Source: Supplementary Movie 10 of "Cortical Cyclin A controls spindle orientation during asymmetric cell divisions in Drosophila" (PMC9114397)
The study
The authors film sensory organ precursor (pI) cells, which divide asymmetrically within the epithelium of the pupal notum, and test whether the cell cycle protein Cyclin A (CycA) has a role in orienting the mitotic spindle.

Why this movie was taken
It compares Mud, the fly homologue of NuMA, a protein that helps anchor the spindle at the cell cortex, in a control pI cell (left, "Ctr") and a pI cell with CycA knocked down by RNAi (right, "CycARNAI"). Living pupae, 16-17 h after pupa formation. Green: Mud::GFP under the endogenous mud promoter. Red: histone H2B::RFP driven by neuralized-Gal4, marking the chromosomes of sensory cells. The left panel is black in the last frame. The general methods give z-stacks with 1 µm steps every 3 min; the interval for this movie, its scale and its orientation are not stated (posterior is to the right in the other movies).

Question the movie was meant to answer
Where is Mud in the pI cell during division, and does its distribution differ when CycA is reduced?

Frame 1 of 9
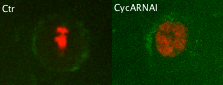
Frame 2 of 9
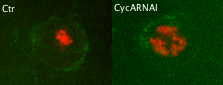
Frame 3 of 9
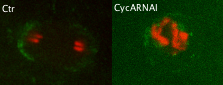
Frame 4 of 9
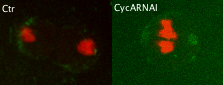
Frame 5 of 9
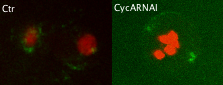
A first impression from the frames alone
The oblique division may follow an oblique Mud cap, not ignore it. Seen: in frames 1-2 Mud already runs from the anterior side round onto the upper flank. In frames 5-6 its brightest part lies at the upper anterior cortex, and in frame 7 the chromatids separate along the line through it. Established: cortical Mud with dynein can orient spindles. Inference: this spindle may align faithfully to the one remaining Mud domain, while the domain itself lies off the body axis or shifts during mitosis. The defect would then be in where the cap sits, or in a missing posterior counter-anchor, and not in the spindle's response to Mud. The cap could also follow the spindle, or the whole rounded cell could rotate.

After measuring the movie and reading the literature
Spindle turns toward an off-axis Mud cap
In the one fly cell filmed with reduced Cyclin A, the front patch of the spindle-anchoring protein Mud already sat at an angle to the body axis before the spindle formed, and the spindle later turned from the body axis toward that patch, while the patch itself also shifted somewhat.

A sensory organ precursor pulls its spindle from two sides: an anterior Mud patch held by Pins, and a posterior one that needs Dishevelled and, in this paper, Cyclin A. The first reader noticed that in the Cyclin A-depleted cell the surviving anterior patch is oblique and the cell divides along it.

First, the limits. This is one of one such cell, in projected images; spindle-to-cap angle across cells cannot be tested here, and cause is not tested at all.

The obliqueness is real. From frame 1, with chromosomes still condensing, Mud spans from the anterior side up the upper flank, midpoint near 140-145 where 180 is anterior. Two bright Mud foci, which I read as poles, give the spindle axis: about 173 in frame 4, 147 in frame 5, 140 in frame 6; chromatids part at 132. The frame 4 plate agrees, normal 179. So the spindle began near the body axis and turned toward a cap that was there first. The gap between them falls by 18-23 degrees between frames 4 and 6 however the cap is measured.

One test went partly against this. The anterior pole lies on the cap and drags its apparent centre toward the spindle. With the pole removed, the gap in frame 6 is still 12-18 degrees, and the cap itself moves 15-20 degrees upward during the turn; the same masks on pole-free frames barely matter. Its lower arm fades. The spindle also overshoots the earlier cap direction by 8-17 degrees in frames 6-7. Cap and spindle therefore adjust together after frame 4, and a plane change may contribute. I give 0.6 that the earlier cap guided the turn.

That Cyclin A loss misplaces the cap is not supported. Control crescents tilt the same way (Fig. 6d; Supplementary Fig. 6f), control divisions average 19-25 degrees off the midline, the control half also divides near its own cap, and a control in Movie 7 turns its spindle too. Whether missing posterior Mud makes the spindle lean on the cap cannot be told.

The paper reports intact anterior Mud, reduced posterior Mud and a 12-degree mean deflection. It measures division against the midline and uses the crescent only for direction; Fig. 4c shows one oblique division aimed into an oblique crescent. The principle is known: in most frizzled and dishevelled precursors the division stays perpendicular to a misplaced Pon crescent. What is left is a modest, testable re-measurement: crescent angle against division angle in the authors' own movies.

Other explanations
1. Cap and spindle shift together, or the cap's late part follows the spindle. For: pole-masked cap moves 15-20 degrees the same way as the spindle in frames 4-6, and the lower arm fades. Against: the obliqueness itself is there in frames 1-3, before any usable spindle axis. As the main cause 0.2; as a contribution likely.
2. Whole-cell rotation. Frame 4 to 5: profile shift 12 degrees against 26 for the spindle; frame 4 to 6: 4 (opposite sign) against 33. The upper arm stays lit. 0.08.
3. Change of optical plane or projection. The background jump comes at frame 6, after the largest turn (4 to 5, equal background); pole separation is 47-55 px. It could explain the fading lower arm and part of the cap shift. 0.12 for the turn.
These three and the guided turn (0.6) are alternatives for the movement.

A separate question is why the cell is tilted at all.
4. Normal variation in the PCP axis, CycA irrelevant to this tilt. For: wide control distributions, control crescents tilted too. About 0.5.
5. Loss of posterior Mud makes the spindle lean on the anterior cap. Fits the Fig. 6c ratio (n = 4 and 6) and the group shift 19.1 to 30.8, but not testable in 1 cell. About 0.4.

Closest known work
Nearest: PMC2637423 (Gomes 2009, opened, passages). In most fz or dsh sensory precursors, which divide at random to the body axis, the division plane is still perpendicular to the Pon crescent; a centrosome-attracting activity, likely Gαi-Pins-Mud, lies in that domain; 22% of dsh1 cells (n = 40) bisect it. Same: spindle follows an anterior domain lying off the body axis. Differs: PCP mutants, Pon rather than Mud, no CycA loss. Left as new: only one CycA-depleted cell in which the Mud cap and spindle can be followed together, and the turn from body axis toward cap.

PMC12084343 (Meru 2025, opened, passages): Meru and CycA recruit posterior Mud; the remaining basal-anterior Pins/Mud pull is unbalanced and raises tilt. Spindle angles are to the dorsal midline, not to the cap.

PMC9114397 is the source paper.

Bellaïche 2001 (Frizzled and spindle rotation in these cells) known only by title from reference lists; not in the open search.

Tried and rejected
Automatic rim fits failed in frames 4-5; jittered fixed centres were used. Frame 3 poles are ambiguous and dropped. Bleed-through tested and absent. Pole masking tested, with the same masks on pole-free frames 1-3 as the check: this rejected my first statement that the spindle ends on the cap within 2-7 degrees, and the statement that the cap stays fixed. Movies 7 and 1 opened: no Mud. A CycA-specific displacement of the cap rejected as unproven because control crescents tilt the same way.

